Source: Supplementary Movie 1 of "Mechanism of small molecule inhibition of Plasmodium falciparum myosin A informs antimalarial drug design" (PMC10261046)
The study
The authors examine how a small molecule, KNX-002, interacts with PfMyoA, a class XIV myosin motor of the malaria parasite, using biochemical assays, X-ray crystallography and parasite growth assays.

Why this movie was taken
It is the no-compound condition of an in vitro motility assay, for comparison with a movie made with KNX-002. There are no cells. Purified PfMyoA (made in insect Sf9 cells) is fixed to a nitrocellulose-coated flow cell through biotin and neutravidin. Chicken skeletal muscle actin filaments labelled with rhodamine-phalloidin are added, then buffer with 2 mM MgATP. The white lines are actin filaments; the myosin is not labelled. Buffer contains 150 mM KCl, 0.15% methylcellulose and 1% DMSO (vehicle), at 30°C. Single grayscale panel, fluorescence microscopy; the black side bars are empty. Frame interval and scale are not given, and no clock or scale bar is seen in the frames supplied.

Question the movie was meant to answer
How do actin filaments behave over time on a PfMyoA-coated surface with ATP and without KNX-002?

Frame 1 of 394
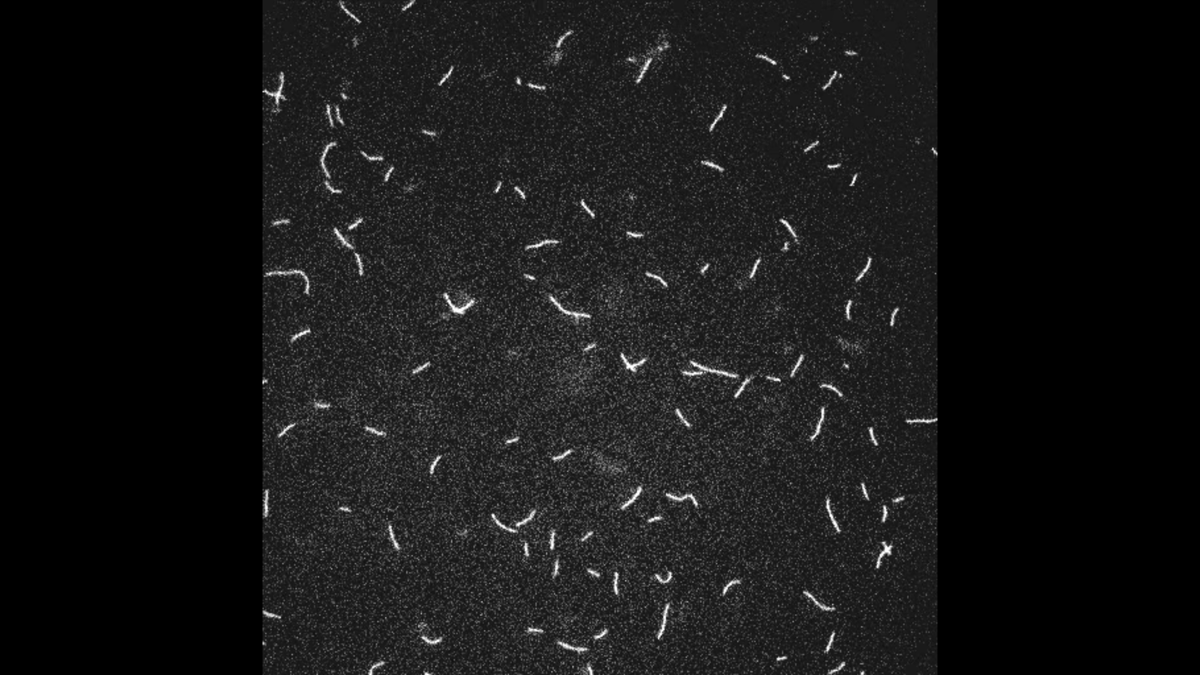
PfMyoA, the short class XIV myosin that helps power malaria parasite gliding and host-cell invasion, has been taken out of the parasite and anchored to a surface, so that its force on actin can be seen directly. Each unlabelled motor is held by a biotin-neutravidin link. In its normal cycle, ATP binding releases the head from actin, hydrolysis primes the lever arm, and rebinding with phosphate release drives the power stroke. Because the motors here are fixed, the actin should move instead, with its pointed end leading if PfMyoA is plus-end directed, as known from other work. Phalloidin stabilises the filaments, so changes in position should report motor activity rather than treadmilling. Methylcellulose limits their diffusion away from the surface, which matters because 150 mM KCl weakens actin-myosin binding. With only the DMSO vehicle present, this run sets the baseline for judging KNX-002.

At this moment many separate, mostly short filaments lie sharply in focus, so they are held close to the motor surface. Their orientations are mixed, as expected if the motors are attached without a shared direction. Some filaments bend, hook or cross, which could reflect uneven motor pulling or simply how they landed. One frame cannot show whether they are gliding; displacement along their own axes will be the test.

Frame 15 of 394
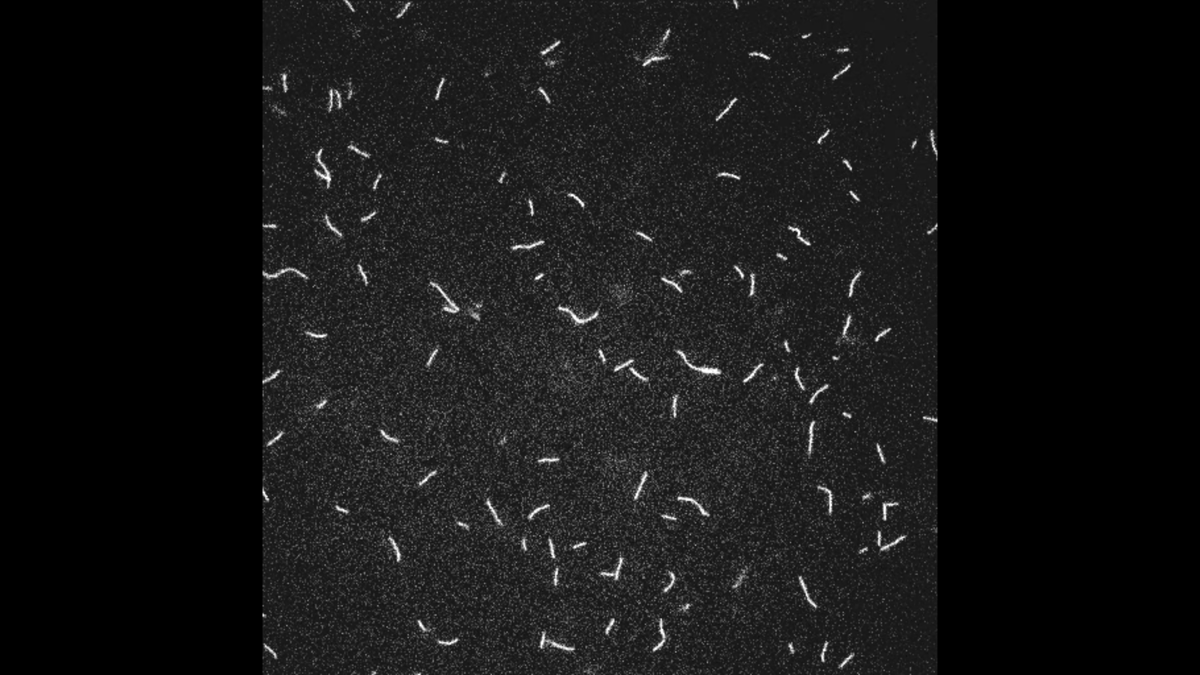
PfMyoA is driving actin: filaments now slide along their own lengths, typically by most of a filament length between frames 1 and 15, which hold only four newly recorded images because the file repeats each one. Neighbours travel in different directions, which rules out flow or stage drift. In the forked pair near the centre, the long filament slides one way while the short one slides the other until they overlap, presumably because their polarities are opposed. Methylcellulose could guide back-and-forth diffusion along a filament's axis, but the steady progress favours ATP-driven power strokes.

Several V shapes separate into two filaments, so some of the bends noted earlier were crossings or contacts rather than strain. Other filaments really do bend: one curved filament below the centre follows its front end around the turn like a snake, and another's front end swings sideways. Motors probably hold the rear while the free tip fluctuates before catching the next head. Displacements vary, and one filament near the lower edge blurs, probably after partly losing its hold on the surface.

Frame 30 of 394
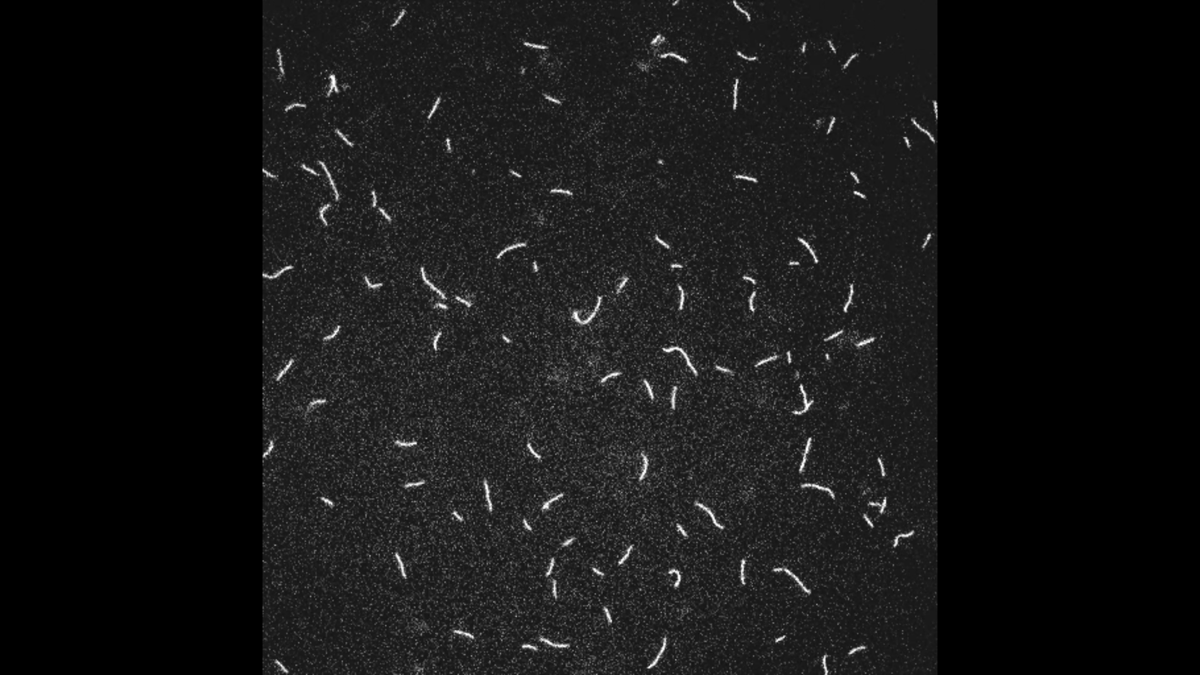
PfMyoA keeps the filaments gliding. Most again advance along their own lengths, at steps similar to before, so the motors have not obviously stalled or run short of ATP. The overlapping pair near the centre now resolves: the long filament backs out and bends away at its front, while the short one continues in the opposite direction, with a clear gap between them. They passed rather than joined, each probably driven according to its own polarity.

The hooked filament at lower right pulls its rear around the bend and partly straightens, as expected if motors spaced along it restrain sideways movement. A nearly upright filament below the central pair moves much less, perhaps because of fewer productive heads or a defective motor resisting.

Motor contact is also being regained. The blurred filament near the lower edge sharpens and then moves, and a faint haze right of centre becomes a sharp filament. Methylcellulose probably kept these loose filaments close enough for heads to recapture them.

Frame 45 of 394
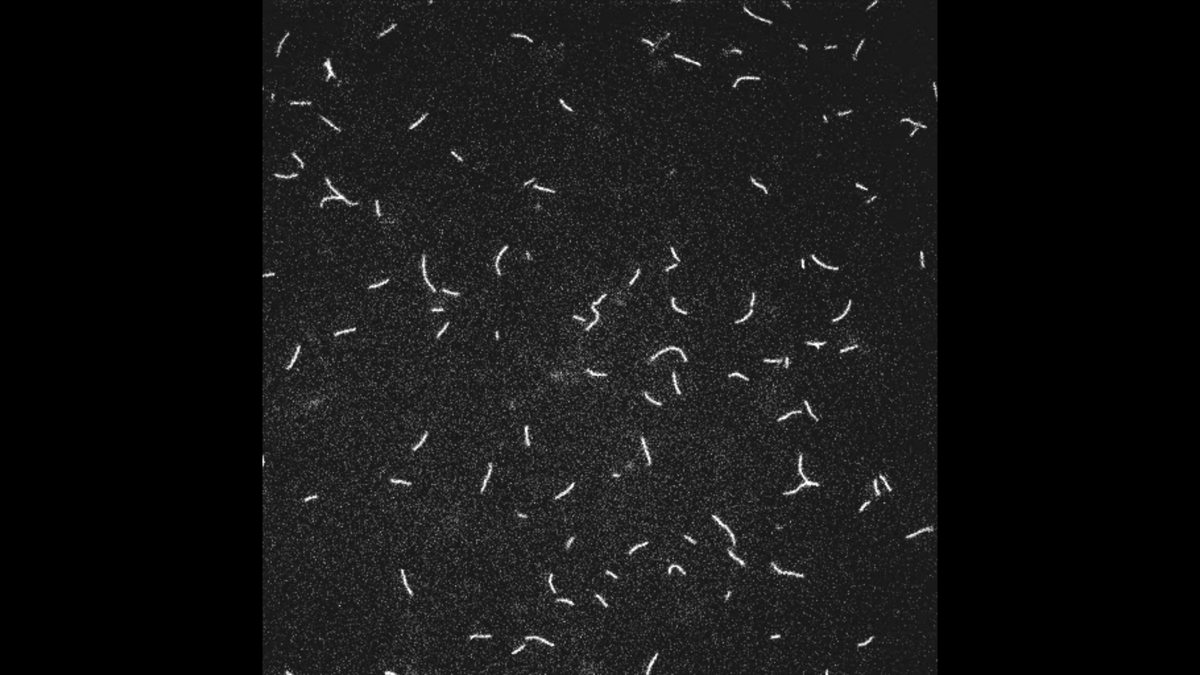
PfMyoA still drives steady, mixed-direction gliding, and this interval shows how filaments behave when they meet. In the branched shape at right, an upright filament runs down into one moving sideways and its front bends at the contact; this looks like a crossing or deflection, since no branching protein was added. The anchor-shaped pair above it parts into two filaments. Farther up, a short filament closes on the one ahead until they look continuous, probably contact rather than annealing.

The long central filament rounds its arch with its rear following its front. The J-shaped filament kinks into a zigzag, perhaps because rear motors push against a held front; the short piece now beside it could be a separate filament or a break. The upright filament that lagged earlier advances, so its delay was temporary and a permanently defective motor is less likely. At far left, one filament fades to haze, probably by detaching, so motor hold remains imperfect.

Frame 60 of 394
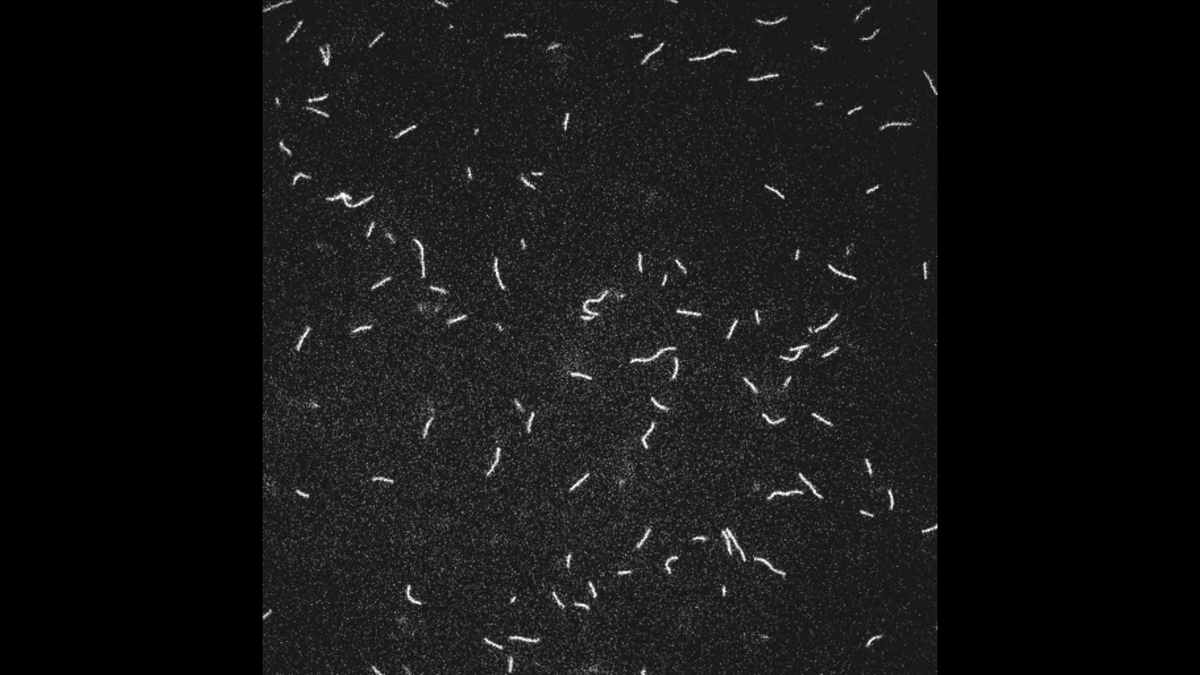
PfMyoA keeps pulling filaments along their own axes at much the same pace, with no sign of failing ATP or motors. The branched shape at right was a crossing, as suspected: the upright filament slides down and straightens while its partner backs away, leaving a gap. At lower right, two filaments that met end to end slide past each other in opposite directions. The shorter one curls back and then lies beside the longer one, so close contact does not bind them together, and their opposed motion fits opposite polarities.

The zigzag filament barely advances but folds tighter. This supports a restrained point with motors still feeding the filament toward it, perhaps a dead head or tangling with its short neighbour. The long arched filament, by contrast, moves leftward and flattens as its rear is drawn in. At left, a short filament blurs into haze and probably detaches, so loss of motor hold continues alongside productive gliding.

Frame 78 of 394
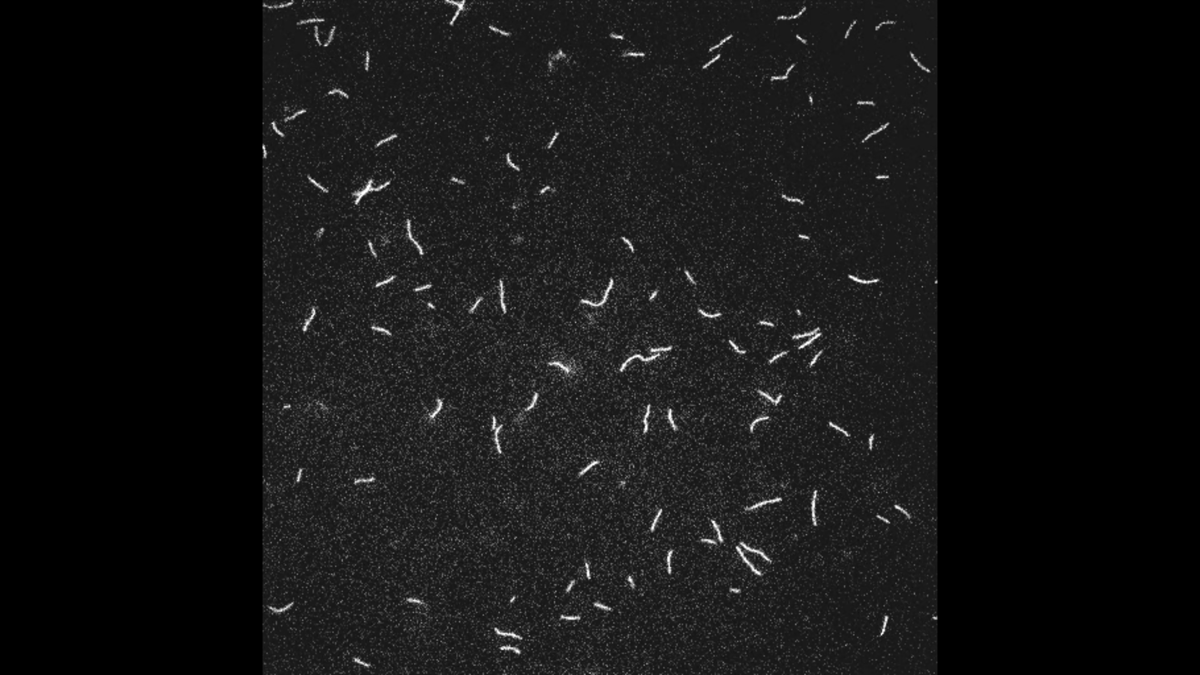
PfMyoA keeps most filaments gliding, and the zigzag filament shows that a restraint can give way. It stays folded at first, then unfolds quickly into an open hook, while the short piece beside it loosens into haze. A permanently bound dead head is now less likely; probably a temporary tether or tangle let go, allowing the motors to draw out the slack. The long arched filament does the reverse: its front scarcely advances while its rear keeps coming in, so it buckles into a wave, probably because the front is held more firmly.

Contact still does not bind filaments together. Near the top right, the seemingly continuous filament separates into two sliding side by side, supporting contact rather than annealing, although breakage is not fully excluded. Below the centre, two filaments meet, cross and part; at lower right, two others converge from opposite directions. A filament near the top dissolves into haze, so detachment continues.

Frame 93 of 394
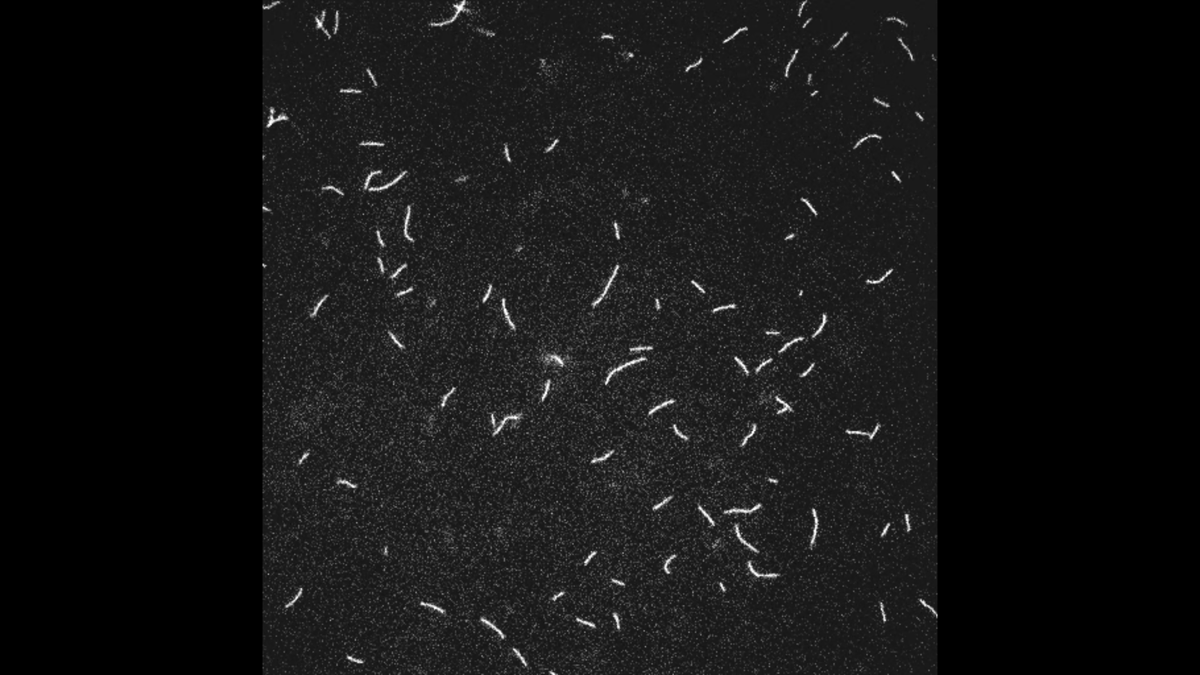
PfMyoA still drives steady gliding, and one pair of filaments now gives a useful polarity test. The two that lay side by side near the top right draw apart in opposite directions. Fragments of one broken filament would share a polarity and glide the same way, so this argues against the breakage left open earlier. Another pair, at right, briefly lines up as one long filament and then separates with a clear gap, again contact without annealing.

Bent filaments release their slack. The former zigzag glides upward and straightens as its rear follows its front. The long arched filament loses its wave as its front moves on, so the hold there was probably temporary.

Not every filament progresses. A partly blurred one left of centre stays almost in place, probably held at one region while the rest fluctuates off the surface. Near the lower left, another filament loses its haze, lies sharp along its length and advances, consistent with motors recapturing its loose part.

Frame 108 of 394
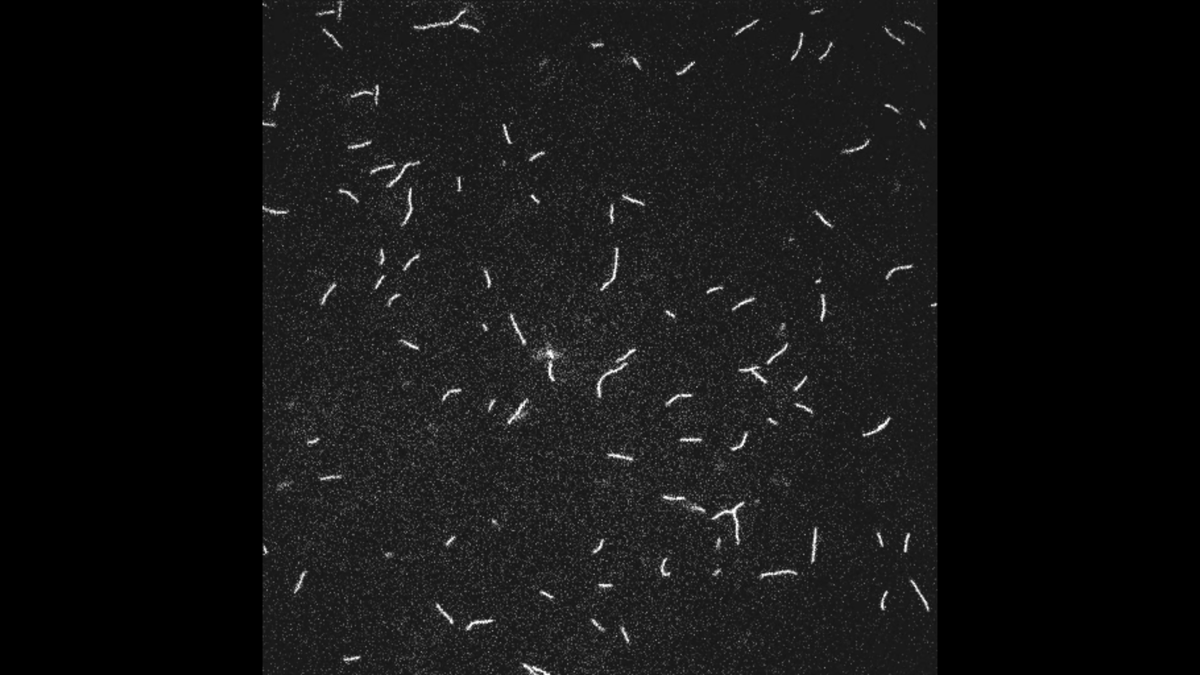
PfMyoA keeps most filaments gliding, and one pair now shows the opposite of the earlier passing pairs. The long arched filament and the short one behind it move in the same direction, staying close together, as expected if both happen to have the same polarity with respect to travel. Bent filaments still follow their fronts: two hooked ones, at right and lower right, draw their rears around and straighten. The Y at lower right is a meeting of two separate filaments, as the upright one glides into the other. Farther up, two filaments meet and cross, so contact still allows sliding.

Motor hold varies locally. The blurred filament left of centre remains in place, strengthening the case for a persistent tether, while another glides up to meet it. A short hook below centre flexes but hardly advances, perhaps pinned by a weakly active head. Elsewhere hazes sharpen into filaments above centre while a short filament at right fades, so recapture and detachment both continue.

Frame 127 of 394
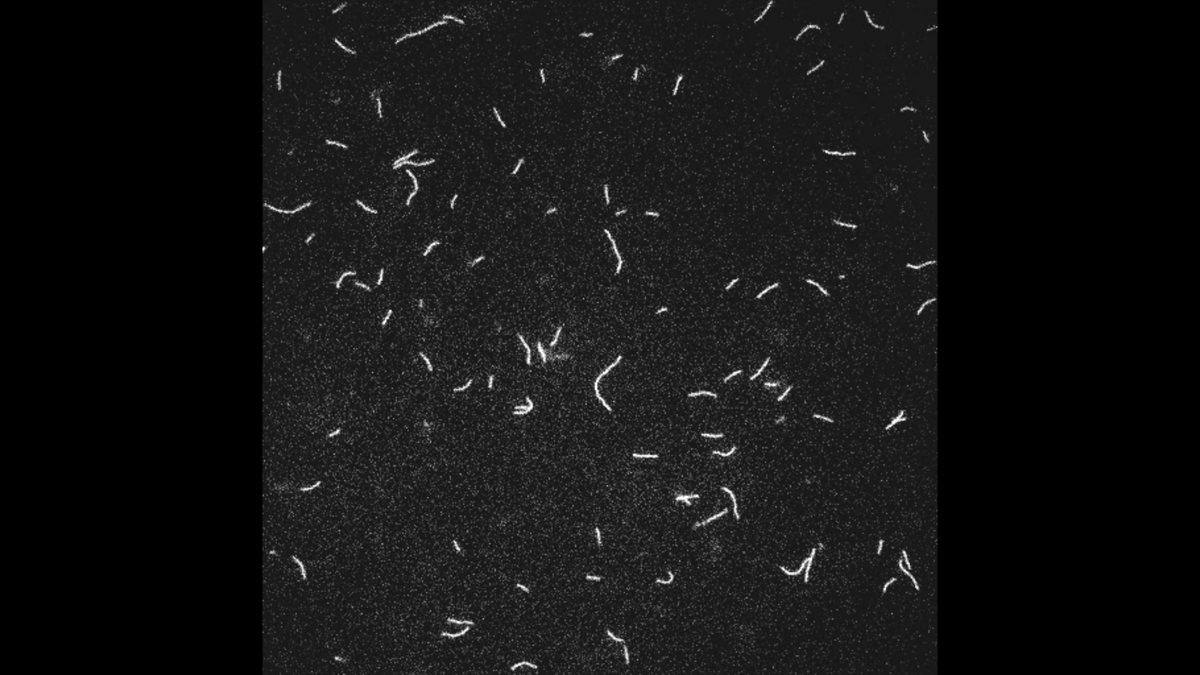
PfMyoA continues to glide actin in all directions without an obvious slowdown, and contact now appears to steer some filaments. At lower right, a filament moving sideways meets an upright one sliding down; its front turns up alongside its neighbour while its rear keeps coming in. The flexible free tip was probably deflected before heads beyond the contact could capture it.

The Y comes apart as one filament slides away and the upright one advances and curves at its front, supporting a meeting of two filaments. The arched filament and its short follower still travel the same way: they touch, show a gap, then look continuous again. That gap argues against stable joining.

The tethered filament left of centre remains partly hazy while its visitor glides through and leaves, so the restraint is local. Just below, haze beside a longer filament sharpens and the longer one's front curls back, making a tight knot that is probably two overlapping filaments.

The short hook below centre keeps one end at the same spot, as it has since the first frame, while its free end swings about 100° counterclockwise. The fixed end is probably pinned. Because the filament stays bent rather than being pulled straight, that is probably its leading end, with motors pushing the rest toward it; in other gliding assays, defects or inactive motors can pin an end in this way (PMC12056559).

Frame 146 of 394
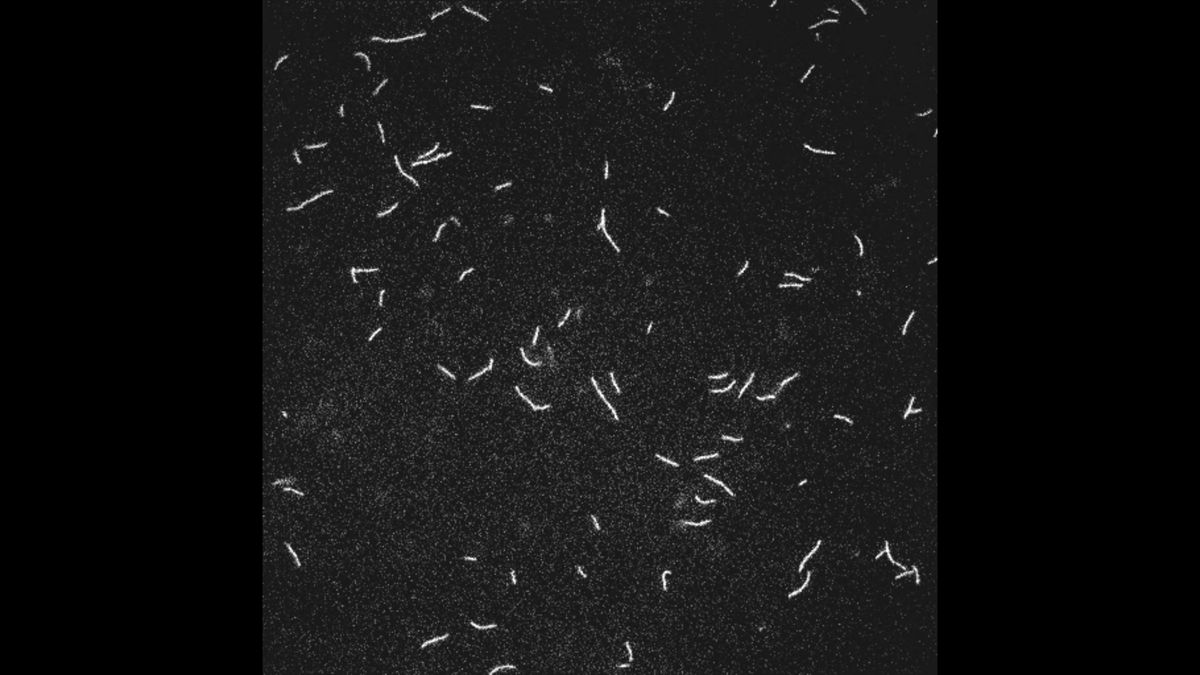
PfMyoA keeps most filaments gliding, and the steered filament at lower right now shows that a deflection can set a new course. Its rear follows the upturned front up alongside its neighbour, while the neighbour slides down until the two part. Heads beyond the contact probably captured the bent tip and pulled it along its new heading.

Two long, apparently continuous filaments also come apart. At upper left a short filament trails a longer one across a gap. The C shape at centre is the arched filament and its short follower in contact; they part again and both glide slowly downward. They were already separate before they met, so this is end-to-end contact between filaments that probably share a polarity, not a break at the bend.

The knot left of centre opens as the longer filament's front leads up and left, with the short one still touching its rear. The short hook below centre straightens about its fixed end, then bends the other way and begins to swing back clockwise. In simulations of pinned filaments, motors stalling near the pin can reverse the rotation in this way (PMC12056559). Filaments near the top and at left fade to haze, so detachment continues.

